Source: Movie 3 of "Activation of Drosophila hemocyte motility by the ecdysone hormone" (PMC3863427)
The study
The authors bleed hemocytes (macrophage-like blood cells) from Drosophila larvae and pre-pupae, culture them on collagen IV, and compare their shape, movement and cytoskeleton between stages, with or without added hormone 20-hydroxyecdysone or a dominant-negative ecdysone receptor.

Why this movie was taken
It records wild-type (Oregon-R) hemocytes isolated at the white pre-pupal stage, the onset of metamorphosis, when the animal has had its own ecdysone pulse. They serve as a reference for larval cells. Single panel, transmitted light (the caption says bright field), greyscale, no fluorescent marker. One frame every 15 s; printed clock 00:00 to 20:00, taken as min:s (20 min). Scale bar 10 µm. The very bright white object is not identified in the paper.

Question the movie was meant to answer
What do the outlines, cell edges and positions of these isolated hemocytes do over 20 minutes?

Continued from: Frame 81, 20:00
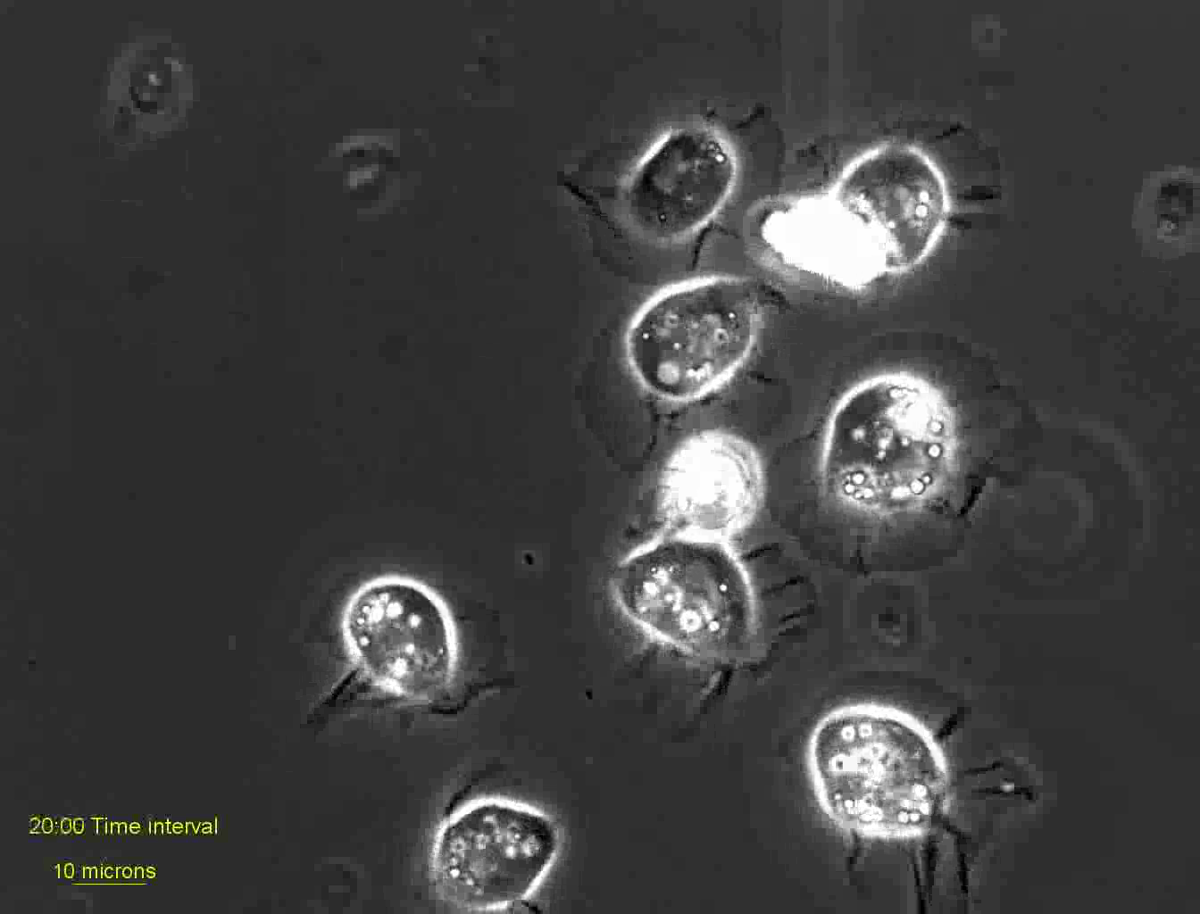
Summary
These pre-pupal hemocytes, probably mostly plasmatocytes, grip collagen IV and constantly rebuild a thin lamella around a thick, granule-filled body. Smooth lamella advances at roughly 1.5–4 µm/min, probably by Arp2/3-driven actin growth. Collapse is often faster: 6–7 µm can go within 15–45 s, probably when adhesions fail under myosin tension, leaving dark folds and rods. At 00:00 several cells are tapered, but these shapes are temporary. The central oval cell extends a long process until 03:30 and withdraws it by 05:00. The lower-right cell collapses its lower flank near 04:00 and its right flank near 06:00, regrows the right by 08:00 and loses it again after 08:30. Folds merge into thick rods around 13:15, and several rods vanish by 14:45. The lowest cell rounds up at 11:00 and spreads again by 18:00, before edges fold once more at 19:45–20:00. Contacts between neighbours also form and fail. After allowing for slight stage drift, the central oval and lower-right bodies shift about 5 µm in total, mostly after 09:45, while most others shift about 2–3 µm.

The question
The movie answers the descriptive question clearly over 20 minutes. The outlines change between round, tapered and angular, and the edges turn over within 15 s to a few minutes, unsynchronised between cells (00:00, 05:00, 09:45, 16:45, 20:00). The positions change little: the largest shifts average about 0.25 µm/min, roughly a third of a body diameter in total, without a lasting front and rear. Two specks on the substrate drift together by just under 1 µm, too little to explain them. The movie only partly serves the wider study. In the paper's movie that file order matches to early larval cells, bodies stay in place and mostly round, with narrow, spiky fringes, over its 10-minute clock. That fits a stage difference, but different optics could hide thin lamellae, and stage alone does not isolate ecdysone. In living prepupae, hemocytes with a blocked ecdysone receptor stay largely immotile (PMC3812043). Without markers the movie cannot confirm actin, myosin or adhesion roles.

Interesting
1. Many dark spikes arise from collapsing lamella and merge into rods (12:45–13:15). Contraction may be zipping together folds held at their tips. I am fairly confident that many are folds, but unsure what drives merging. Membrane and F-actin reporters, with and without myosin inhibition, would test this.

2. The central oval cell joins the compact cell near 07:30, loses that taper by about 08:30 and presses against it from 19:00 to 20:00; the uppermost pair also reconnects by 05:00. Migrating embryonic hemocytes repel after their lamellae collide, but not after meeting the lamella of a static cell (PMC4398973). The lack of lasting repulsion here may therefore reflect near-stationary cells rather than a pre-pupal change in adhesion. Confidence is low, because crowding could also force contact. Tracking many collisions of moving and static cells, with an adhesion reporter, would test it.

3. Two bodies creep about 5 µm despite unstable edges. About 2 µm of the lower-right cell's shift comes between 12:30 and 14:00, toward the side where its rod forms and then fails. A loaded rod could have tugged the body before letting go, or biased protrusion and crowding could have moved it. The shift is clear, its cause uncertain. Hour-long tracking of isolated cells alongside traction-force measurements could separate these.

